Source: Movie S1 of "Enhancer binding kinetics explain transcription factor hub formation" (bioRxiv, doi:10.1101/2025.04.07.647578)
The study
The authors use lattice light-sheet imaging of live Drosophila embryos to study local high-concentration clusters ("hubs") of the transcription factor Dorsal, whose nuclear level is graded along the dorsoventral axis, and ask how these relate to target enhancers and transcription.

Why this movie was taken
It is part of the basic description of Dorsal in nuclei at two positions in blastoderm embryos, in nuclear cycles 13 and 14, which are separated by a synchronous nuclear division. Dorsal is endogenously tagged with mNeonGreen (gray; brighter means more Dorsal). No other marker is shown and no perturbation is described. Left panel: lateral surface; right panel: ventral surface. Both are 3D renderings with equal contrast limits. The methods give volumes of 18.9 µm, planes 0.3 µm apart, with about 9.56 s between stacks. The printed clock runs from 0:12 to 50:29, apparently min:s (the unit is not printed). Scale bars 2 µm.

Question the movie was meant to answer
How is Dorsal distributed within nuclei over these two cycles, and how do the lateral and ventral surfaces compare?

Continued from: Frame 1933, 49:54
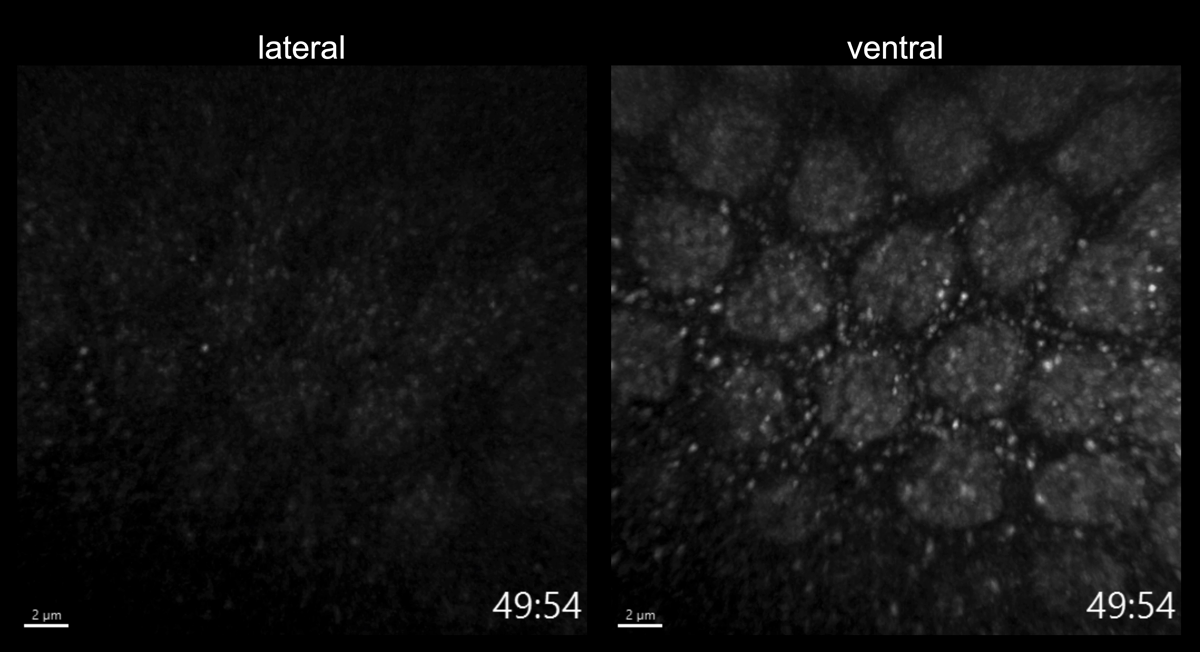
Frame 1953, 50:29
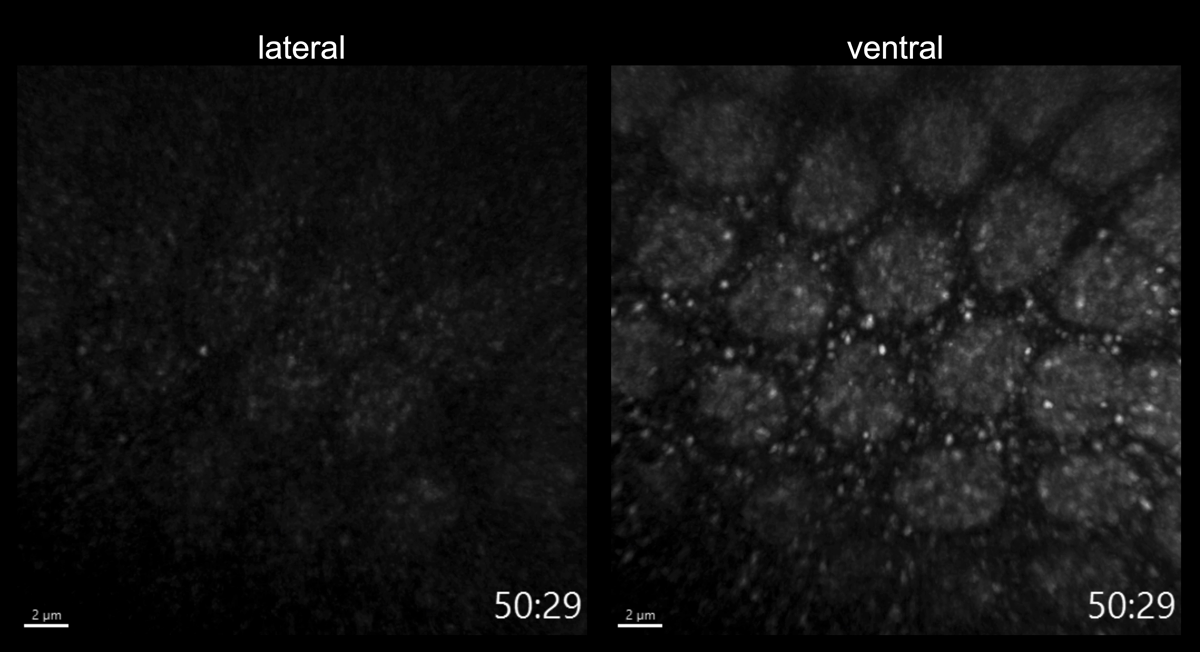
The ventral nuclei end the movie still intact in cycle-14 interphase, with no net change in size, arrangement or Dorsal level over these 35 seconds. Only the fine pattern changes. In one lower central nucleus, two brighter Dorsal foci keep their places for about 12 seconds, then weaken and merge into even mottling by 50:29. Hub turnover over roughly ten seconds would do this, as would rotation or a depth shift. Bright puncta between nuclei also regroup, without a matching change in nuclear Dorsal.

Several lateral nuclei still show weak clusters of foci at 50:29, so they hold some Dorsal to the end although little diffuse signal remains above their surroundings.

Across both cycles, this movie supports rapid refilling after mitosis, foci appearing within minutes, concentration then falling largely as growth dilutes a roughly constant nuclear content, and continued rearrangement of foci without coarsening. Ventral nuclei generally hold more Dorsal, but the late lateral–ventral contrast also includes embryo age, depth and possible bleaching.

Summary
Toll signalling is known to free Dorsal from Cactus so that nuclei can import it. Each mitosis disperses nuclear Dorsal, and each interphase rebuilds it. At 0:12 no nuclei stand out. Both surfaces refill by 2:19; concentration peaks around 3–4 minutes and then falls while nuclei keep swelling. Lateral foci dissolve by 14:39, their diffuse pool is gone by 15:48, and nuclei reappear from 19:28–19:39. Ventral nuclei lose Dorsal mostly at 19:28–21:23 and recover from 27:10–27:22. Ventral interphase 13 lasts about 20 minutes against 14, so these are probably separate embryos cycling at different rates. Envelope breakdown and re-formation best explain these cycles, although no envelope marker is shown.

In cycle 14, ventral nuclei load fast until about 30:03, dim until about 39 minutes as they grow, then hold a steady level to 50:29. Lateral nuclei peak near 23:07, fade and remain faintly recognisable to the end. Within about two minutes of refilling, Dorsal forms many fine foci over a diffuse pool. Most of their pattern is replaced by the next new view, about 12 seconds later, without coarsening. Bright puncta, mostly between nuclei, are probably cytoplasmic; a few overlap nuclei in the rendering.

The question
The movie answers this partly. Dorsal is unevenly distributed within nuclei on both surfaces and in both cycles: many submicron foci sit over a diffuse pool (4:14 and 19:04 for cycle 13; 30:26 and 32:34 for cycle 14). Ventral nuclei hold more Dorsal. At 30:26 their signal above the cytoplasm is about four times the lateral one, but comparing each surface at its own cycle-14 peak (about 30:15 and 23:07) reduces this to about twofold. Lateral nuclei are dimmer, yet foci remain visible, so high nuclear Dorsal is probably not required for clustering.

These ratios are approximate, because they come from rendered brightness in what are probably two embryos, and depth, bleaching and noise contribute. Some views repeat while the clock advances, and nuclei may rotate, so true focus lifetimes, DNA binding, enhancer contact and transcription cannot be judged here.

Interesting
1. *Puncta follow the cortex's cycle.* Bright ventral puncta are dense during mitosis and early refilling, thin to about half in the minutes after, form a network around nuclei by 19:04, survive mitosis and scatter after about 26:58. Membrane furrows are known to deepen by metaphase and regress as mitosis ends (PMC4359736), which fits this timing. Bright puncta are almost absent laterally at equal contrast, which argues against general autofluorescence. They may be vesicles or Dorsal assemblies near furrows. Test with membrane and endosome markers, untagged embryos and reduced Toll signalling.

2. *Foci and the diffuse pool part company.* At mitotic entry lateral foci vanish about a minute before the smooth pool is gone, probably as condensing chromosomes release Dorsal; in late cycle 14 the reverse holds, and foci outlast much of the diffuse pool (28:31–50:29). Binding to DNA or partner proteins might retain Dorsal at low concentration. My confidence is moderate for the first and low to moderate for the second, given noise. Test with a chromatin marker, stage-matched embryos, single-molecule tracking and DNA-binding mutants.

3. *Growth dilutes a nearly constant nuclear content.* After loading, ventral signal above the cytoplasm falls by about 40% in each cycle (4:14–12:31 and 30:03–37:23) while estimated nuclear volume grows about 1.7- to 1.8-fold, so total Dorsal barely changes. Earlier live work described ventral levels building slowly through interphase (PMC4400154). Refilling to a higher peak in cycle 14, then holding steady, makes bleaching an unlikely main cause. The volumes assume spheres. Test with less frequent imaging, bleaching controls and volumetric measurement of total nuclear Dorsal.

